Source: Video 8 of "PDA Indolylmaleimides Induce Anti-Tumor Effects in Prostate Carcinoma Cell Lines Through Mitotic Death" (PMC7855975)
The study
The authors expose two human prostate carcinoma cell lines (PC-3, LNCaP) and one canine line (CT1258) to two synthetic indolylmaleimides, PDA-66 and PDA-377, and compare how the cells respond.

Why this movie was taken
It is one of a set of live imaging movies of the three lines with compound or with DMSO solvent alone. The file's numbering is ambiguous: by the long supplementary list it is PC-3 with 10 µM PDA-66, but if the published set has only 15 movies it could be LNCaP with 10 µM or CT1258 with 5 µM PDA-66. Cell line and dose are therefore unsure. Cells were seeded in a 96-well plate and given compound after 24 h. Single panel, greyscale; no fluorescent marker is described. The printed clock (days:hours:minutes:seconds) runs from 0 to 3 days (72 h) over 145 frames, about 30 min apart if evenly spaced, although the methods state an image every 15 min. Scale bar 250 µm.

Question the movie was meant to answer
How do the shape, number and behaviour of the cells compare over 72 h with the compound present?

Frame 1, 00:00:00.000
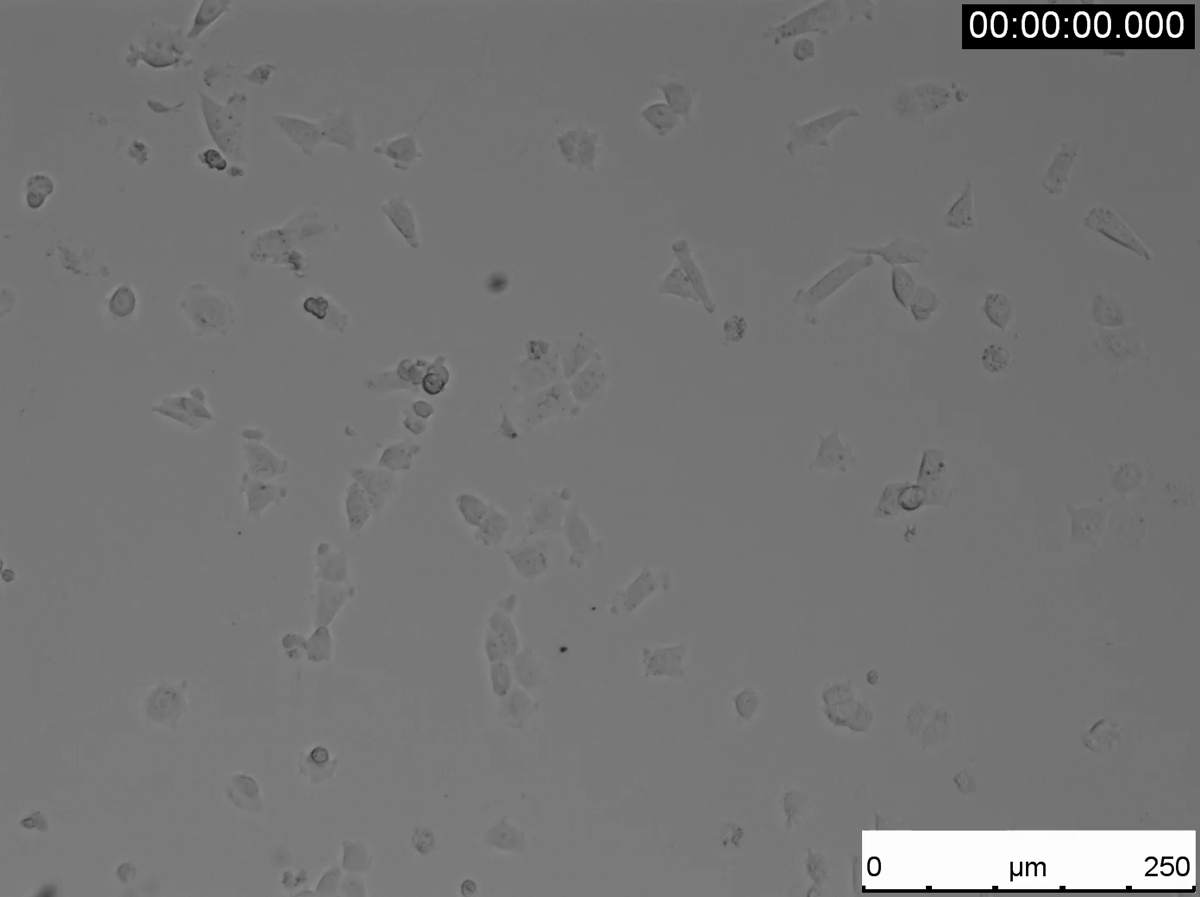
These are prostate carcinoma cells, an epithelial tumour line growing as a sparse adherent culture about a day after seeding. Such cells normally grip the plastic through integrin adhesions, spread and crawl with actin-driven protrusions, and hold neighbours through cell-cell contacts. To divide, they round up, build a microtubule spindle, split and flatten again, usually within an hour or two. Over 72 h an unhindered culture should therefore fill much of the free surface. PDA-66 is an indolylmaleimide related to a GSK-3 inhibitor, but in earlier work it affected GSK-3 activity only slightly (PMC3922486) and is reported to depolymerise tubulin in vitro (PMC5085236). If it acts that way here, mitosis would be the step most at risk. The movie asks whether the cells keep spreading, moving and dividing in its presence.

At clock zero most cells are attached and spread: some are polygonal or spindle-shaped with tapered ends, others sit in pairs, short chains and small islands, with much bare substrate between them. This unlabelled contrast comes from thickness and refraction, so flat cells look faint and rounded ones dark-rimmed. The few compact round cells, some lying on spread neighbours, could be mitotic, poorly attached or dying, and one frame cannot tell. A few knobbly, granular cells are probably dying already, perhaps from plating stress. The shapes alone do not settle which line this is, and no drug effect can be read yet.

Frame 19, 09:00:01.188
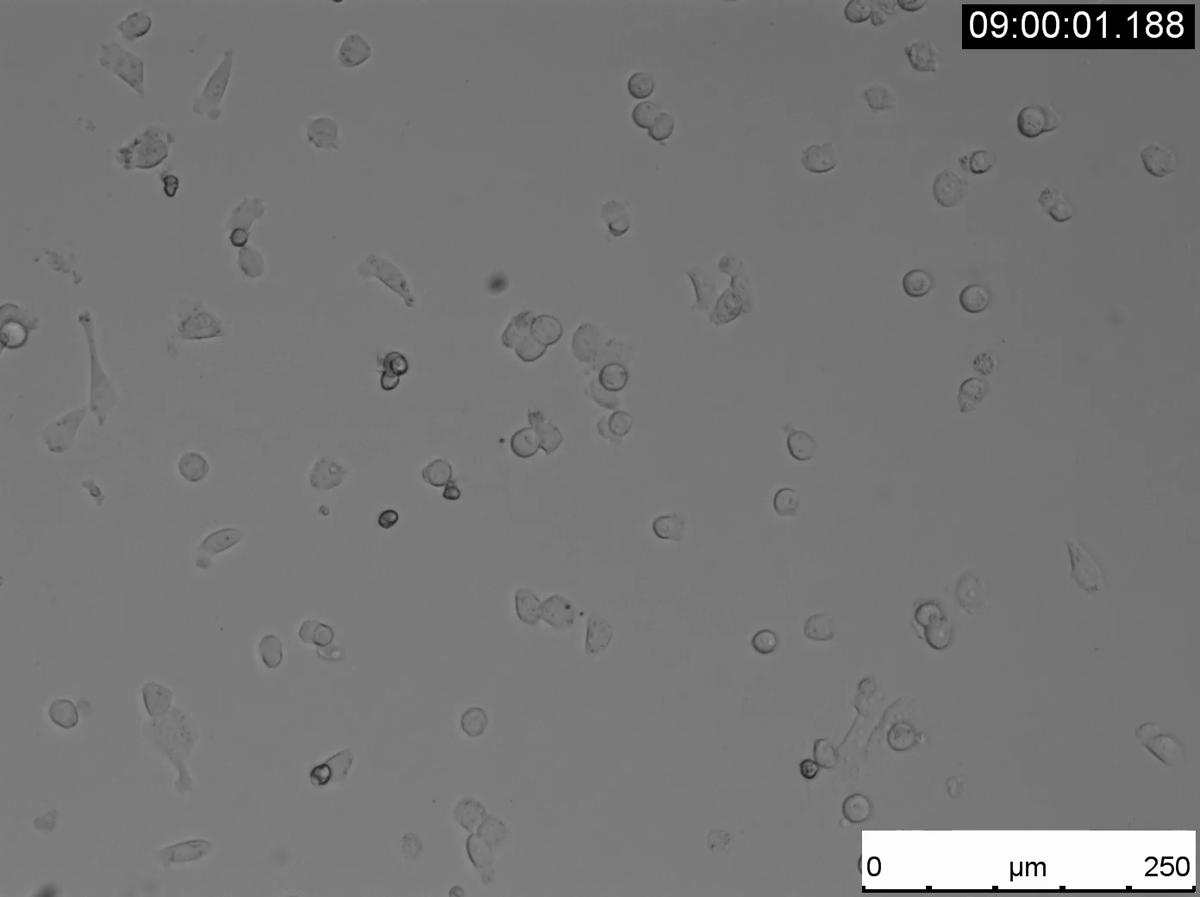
Many cells have given up their spread shape and rounded up over these nine hours, and some stay round far longer than a normal division takes. One isolated sphere on the right is round from about 2 h and still single at 9 h; its neighbour is round by 7 h and also stays undivided. The change is gradual: a few smooth round cells appear within the first hours, then they accumulate until they make up roughly half the population. Cells that stay flat still change shape and move, some elongating into narrow spindles, so actin-driven motility persists.

Most newly rounded cells have smooth, intact outlines without obvious blebs, which argues against widespread death so far. Round cells are not abnormal in themselves: a fast-growing companion culture has many, but there a round cell with a chromosome plate becomes two daughters within about an hour. A sphere lasting seven hours therefore suggests a mitosis that cannot finish, probably through a disturbed spindle and a held checkpoint. Weakened adhesion or cortical contraction could look the same. Without chromatin labelling or a solvent control in this movie, cause and drug dependence remain unproven.

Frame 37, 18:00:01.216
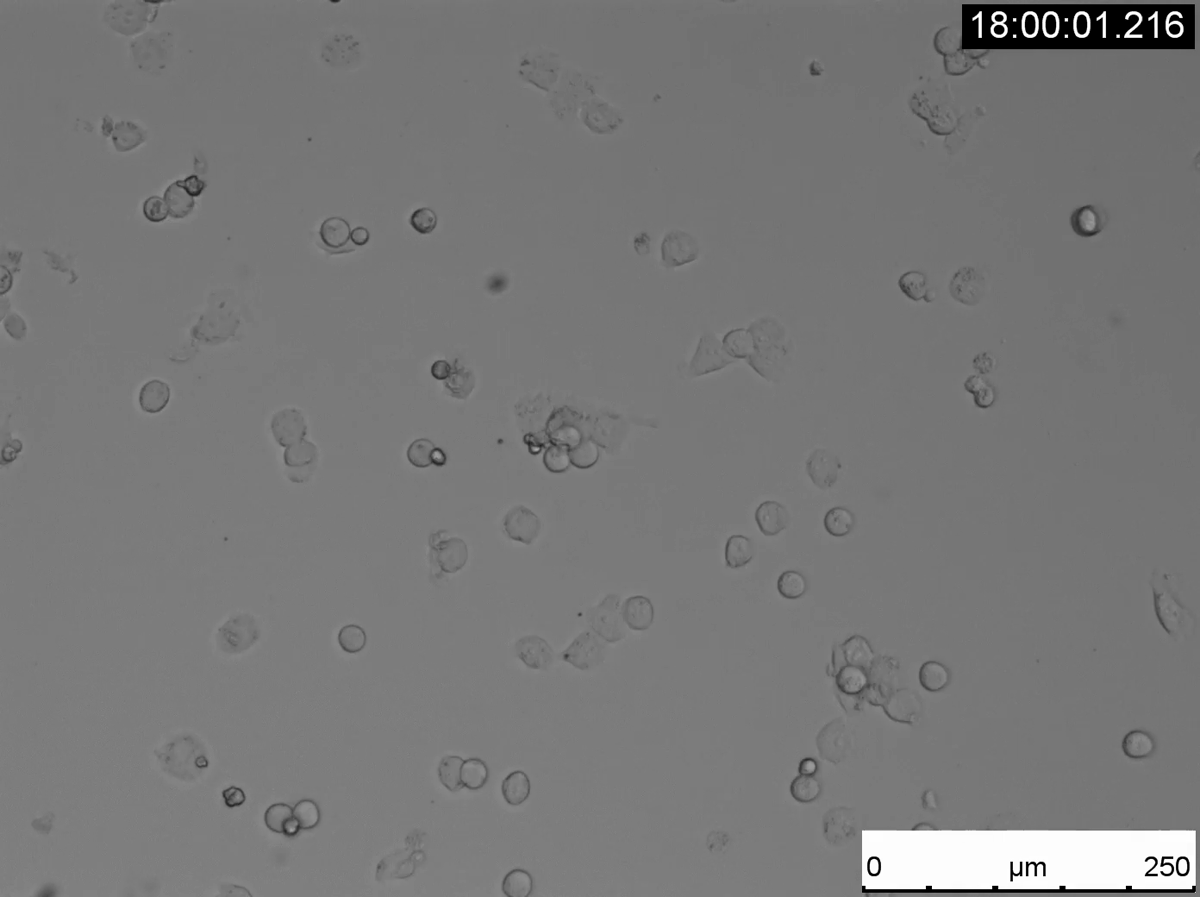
The culture has largely lost its polarised crawling cells. The long spindles of the 9 h mark have shortened, and the cells still attached are mostly blunt, broad and faint, some granular, beside many smooth spheres. Microtubule disruption could explain both features, since it can remove the front-rear axis and also hold mitotic cells round, but altered adhesion or kinase signalling remains possible.

The two long-lived spheres on the right leave the round state in opposite ways, neither yielding two daughters. One, round since about 7 h, flattens at 15 h as a single broad, granular cell. The other, round since about 2 h, stays smooth to about 14 h, then turns irregular and carries a small protrusion by 18 h. In other cells held in mitosis, escape without division and death compete in just this way (PMC3006339), so arrest followed by slippage or death is the leading reading, though DNA is unseen.

Round cells also gather into a tight central cluster, which later shows flatter cells at its edge, so contacts and some spreading persist. A few cells become dark, shrunken and knobbly, consistent with apoptosis. Overall cell number shows no clear rise, although cells crossing the field edge limit that reading.

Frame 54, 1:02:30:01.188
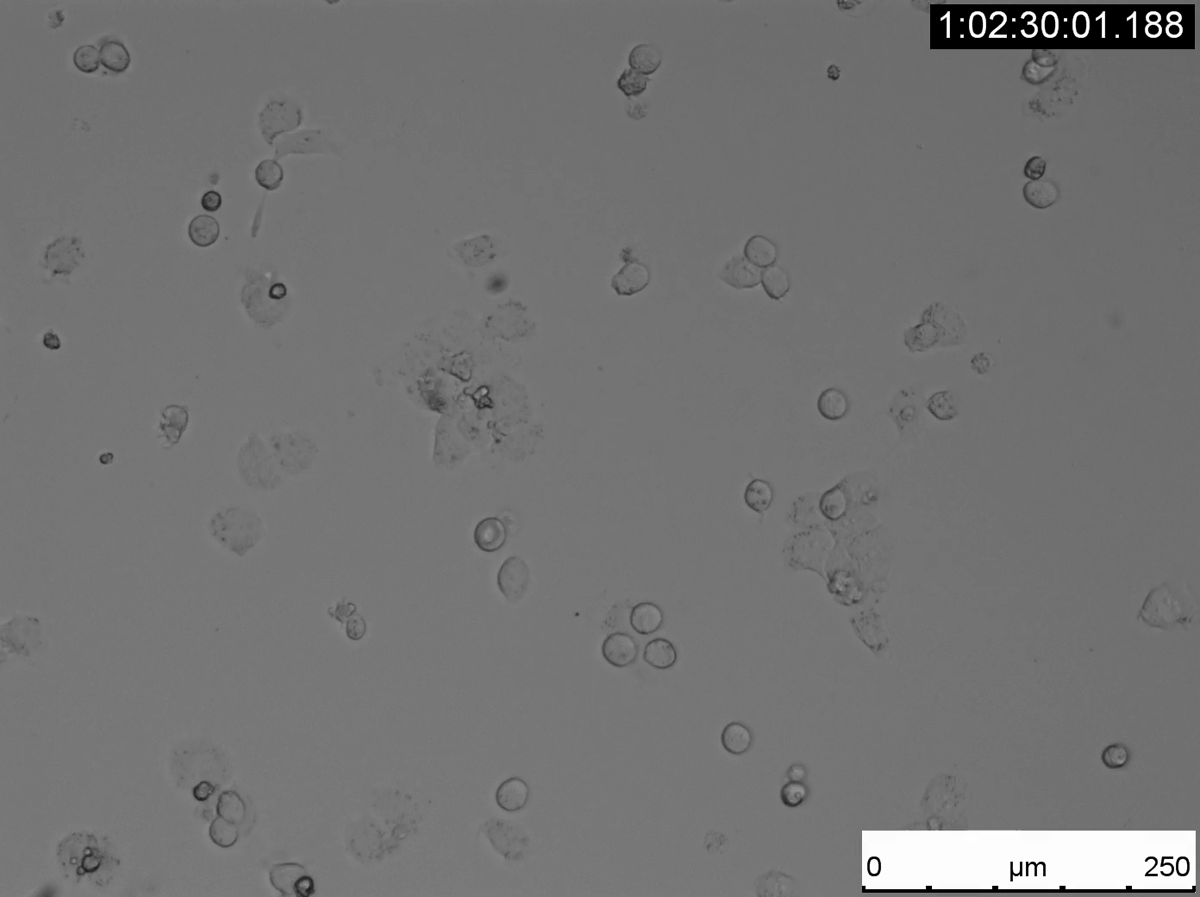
Rounding now looks like a temporary state with more than one outcome, and even violent blebbing can be survived. Two touching cells retract almost together, stay as smooth spheres from about 20.5 to 24 h, become a mass of blebs at 24.5 h, and yet lie flat as two broad, granular cells by 25.5 h. Cortical contraction as a cell leaves the round state would bleb like this, so bubbles alone do not prove death. A single neighbour is round by 21.5 h and flat by 24.5 h without visible daughters. Near-synchronous rounding would suit sister cells entering mitosis together, and flattening undivided would suit slippage after a disturbed spindle, which can leave one tetraploid cell. Without a DNA label, temporary adhesion loss remains possible.

Not every cell recovers: a nearby cell, round since about 17.5 h and smooth to 26 h, is shrunken and irregular with small protrusions by 26.5 h, probably starting to die.

The central cluster opens into thin, spread cells around dark, knobbly remnants, so adhesion and spreading machinery still works beside local death. Smooth spheres remain common and the population has not visibly grown, so any divisions are not producing clear net growth.

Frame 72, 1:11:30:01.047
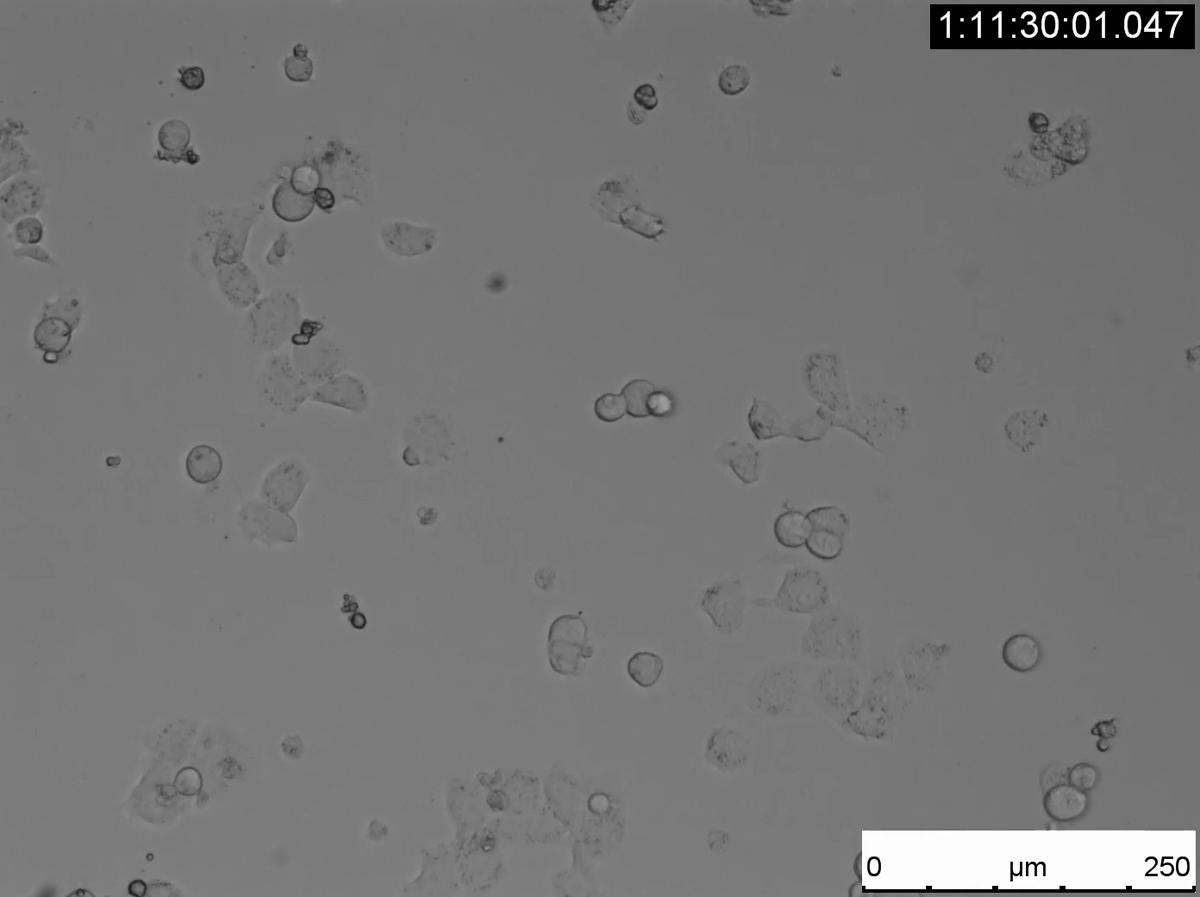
Rounding and re-spreading now run side by side, and the balance has moved toward spread cells. The central cluster unpacks again: two smooth spheres sit among its flat cells at about 31 to 32.5 h, and by 35.5 h it has become a loose chain of broad, blunt cells around dark remnants. The large right-hand island also loosens into separate granular cells. Adhesion and crawling therefore persist, but long polarised shapes remain rare.

Several spheres, some close to 30 µm across, are larger than the roughly 20 µm spheres of the first day. Cells that left mitosis undivided, kept growing and rounded again would look like this, so polyploidy is a reasonable guess, but swelling or fusion could also enlarge them and DNA content is unseen.

Heavy blebbing again has mixed outcomes. Three touching upper-left cells become one grape-like mass by 28 h, but by 29.5 h two flat cells lie there beside one compact, dark-rimmed body, so probably only one died. An upper-right group blebs heavily at 32.5 h and may be dying. With no clear rise in cell number, proliferation still appears stalled or offset by loss.

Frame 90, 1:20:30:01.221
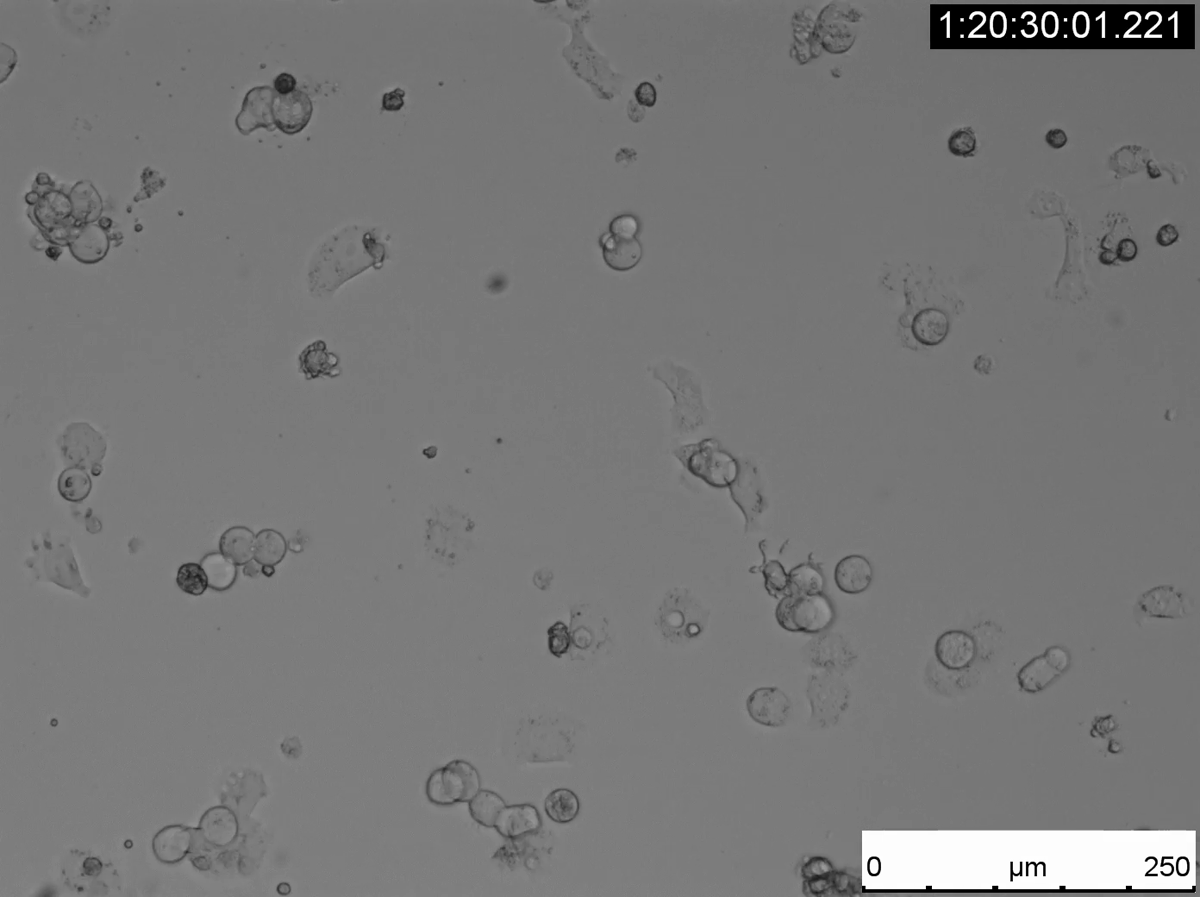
The balance has swung back toward rounding, so the shift to spread cells at 35.5 h was temporary, and death now closely follows rounding in some cells. A spread upper-right cell is still flat at about 41.5 h, spherical by 43 h and dark, shrunken and knobbly by 44.5 h. A flat cell left of centre probably takes the same path and ends in a mass of blebs. So fast a collapse suggests apoptosis, either straight from interphase or soon after a failed mitotic entry; nuclei are unseen.

Other spheres last far longer: one lower-right cell stays round for all nine hours, becoming oval and then unevenly two-lobed. That outlasts a normal mitosis and would suit arrest with abortive furrowing, though a large bleb or a second cell could look similar.

The bottom island has given way to a chain of spheres. Yet one flat cell travels with a dark remnant attached, and a few elongated cells reappear, so motility persists in a visibly thinner attached population.

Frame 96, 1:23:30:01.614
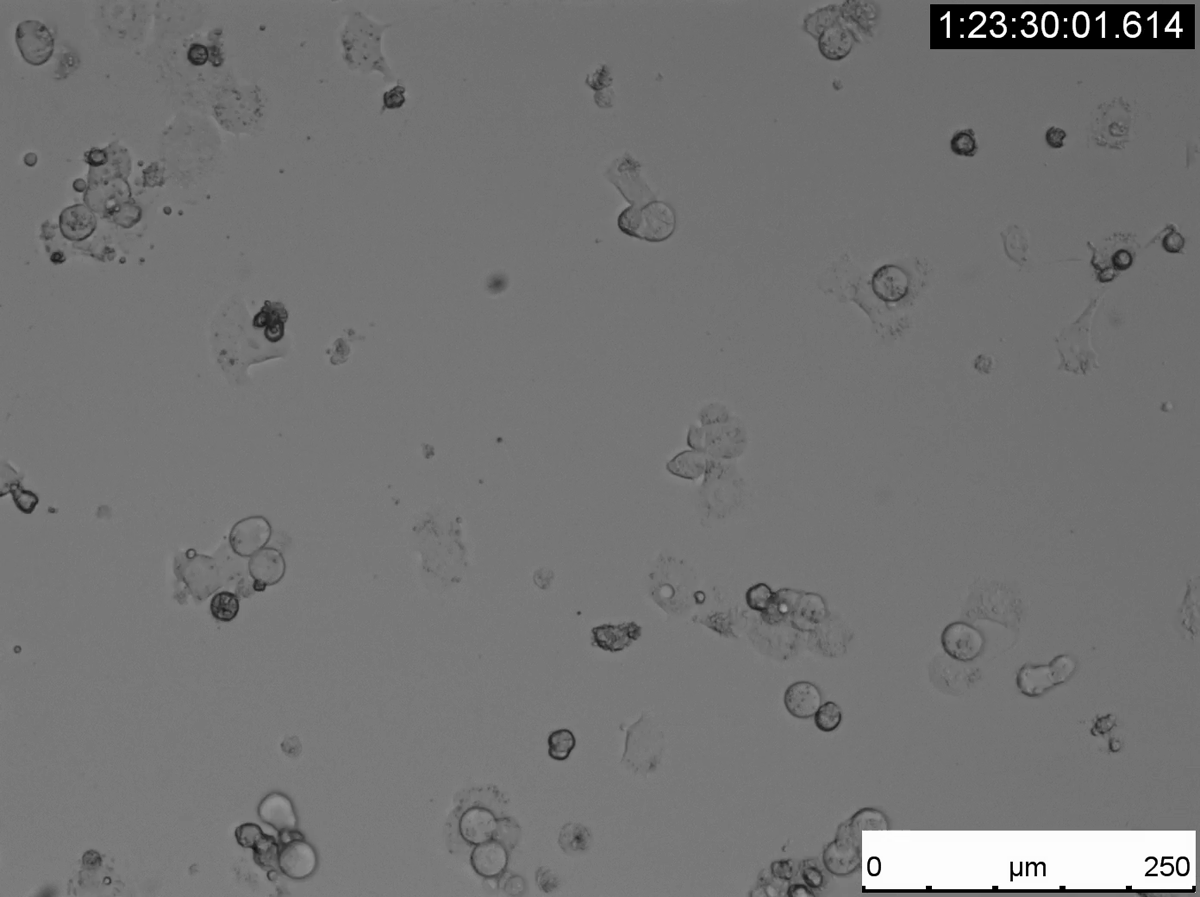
Rounding remains reversible for some cells and closely precedes death for others. The upper-left spheres flatten between about 45 and 46 h, then separate as thin cells. The central group also unpacks, and one sphere in the left chain spreads into a broad, granular cell by 47 h. Meanwhile, a flat lower-central cell contracts at 45 h and appears to become a dark, shrunken body, consistent with fast apoptosis. Two flat neighbours to its right take opposite paths: one rounds from 44.5 h and is a smooth, undivided sphere to 47.5 h, while the other is flat at 45 h, blebbing at 45.5 h and a small dark-rimmed body by 46 h, probably dead.

The two-lobed lower-right cell returns to an oval, then becomes a dumbbell again, still undivided. Reversible pinching makes a second cell less likely and suits unstable cortical contraction, perhaps failed furrowing during arrest.

The crawling cell on the left drops its remnant, moves against the blebbed corpse and carries that away. The remnant was therefore only loosely held; neighbouring cells can engulf corpses, but here simple sticking explains as much.

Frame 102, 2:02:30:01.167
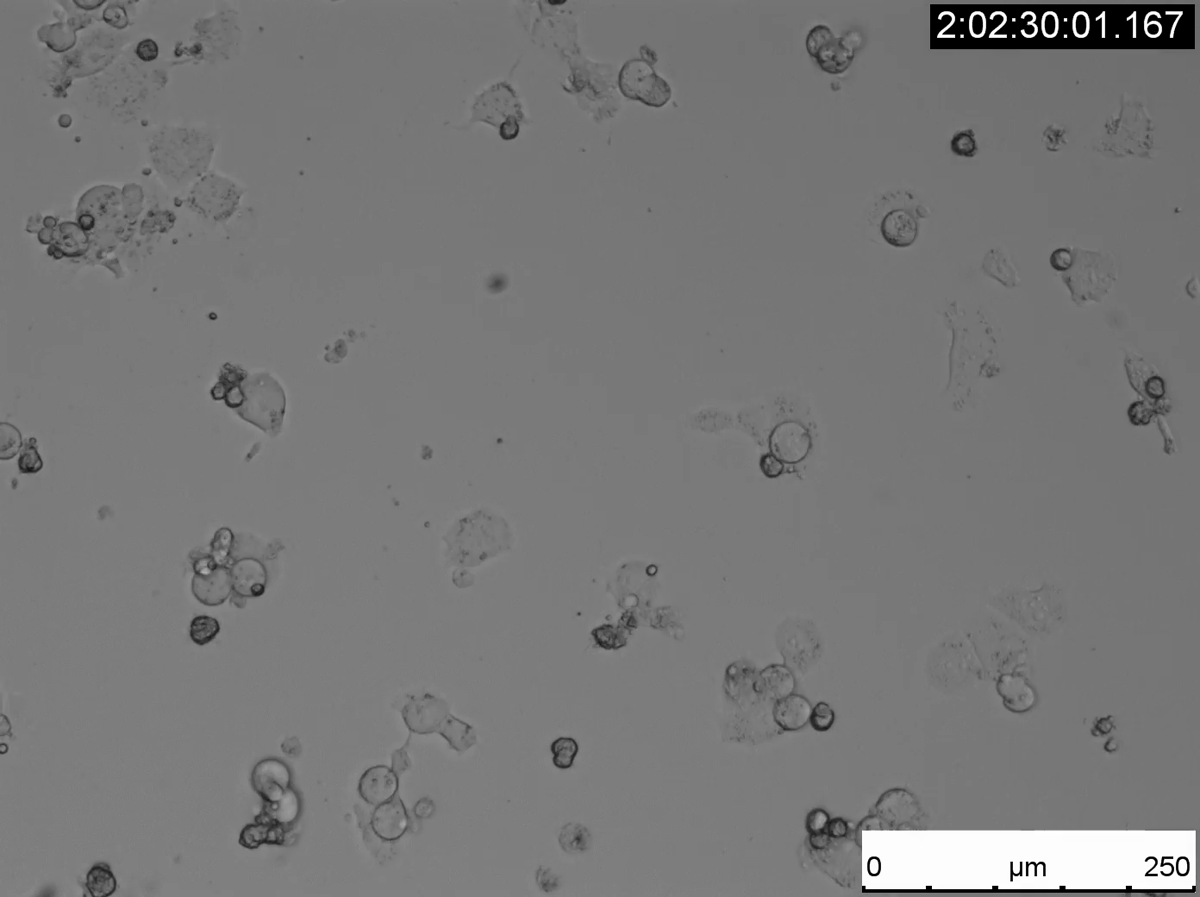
The surviving cells still crawl and re-spread, but none clearly yields two daughters. The sphere beside the lower-right dumbbell, round since about 38 h, turns angular with small blebs at about 48.5 h and spreads as one flat cell by 49.5 h. Some ten hours round followed by flattening undivided fits mitotic slippage better than a brief loss of adhesion, though DNA is unseen. The dumbbell, round since about 35 h, draws its lobes together from about 49 h into a compact, still round body, which strengthens the case for reversible contraction over completed cytokinesis.

Rounding also continues: one cell of the central group becomes a sphere by 48 h and remains undivided at 50.5 h, longer than a typical division. The lower-central sphere stays round too, beside its condensed, probably dead neighbour.

The corpse-carrying cell on the left moves down, swings right and turns back, with the corpse outside its edge, which favours durable sticking over engulfment. Its frequent turning suggests that protrusion works but front-rear polarity is unstable, perhaps through altered microtubules or kinase signalling. Cell number still shows no clear gain.

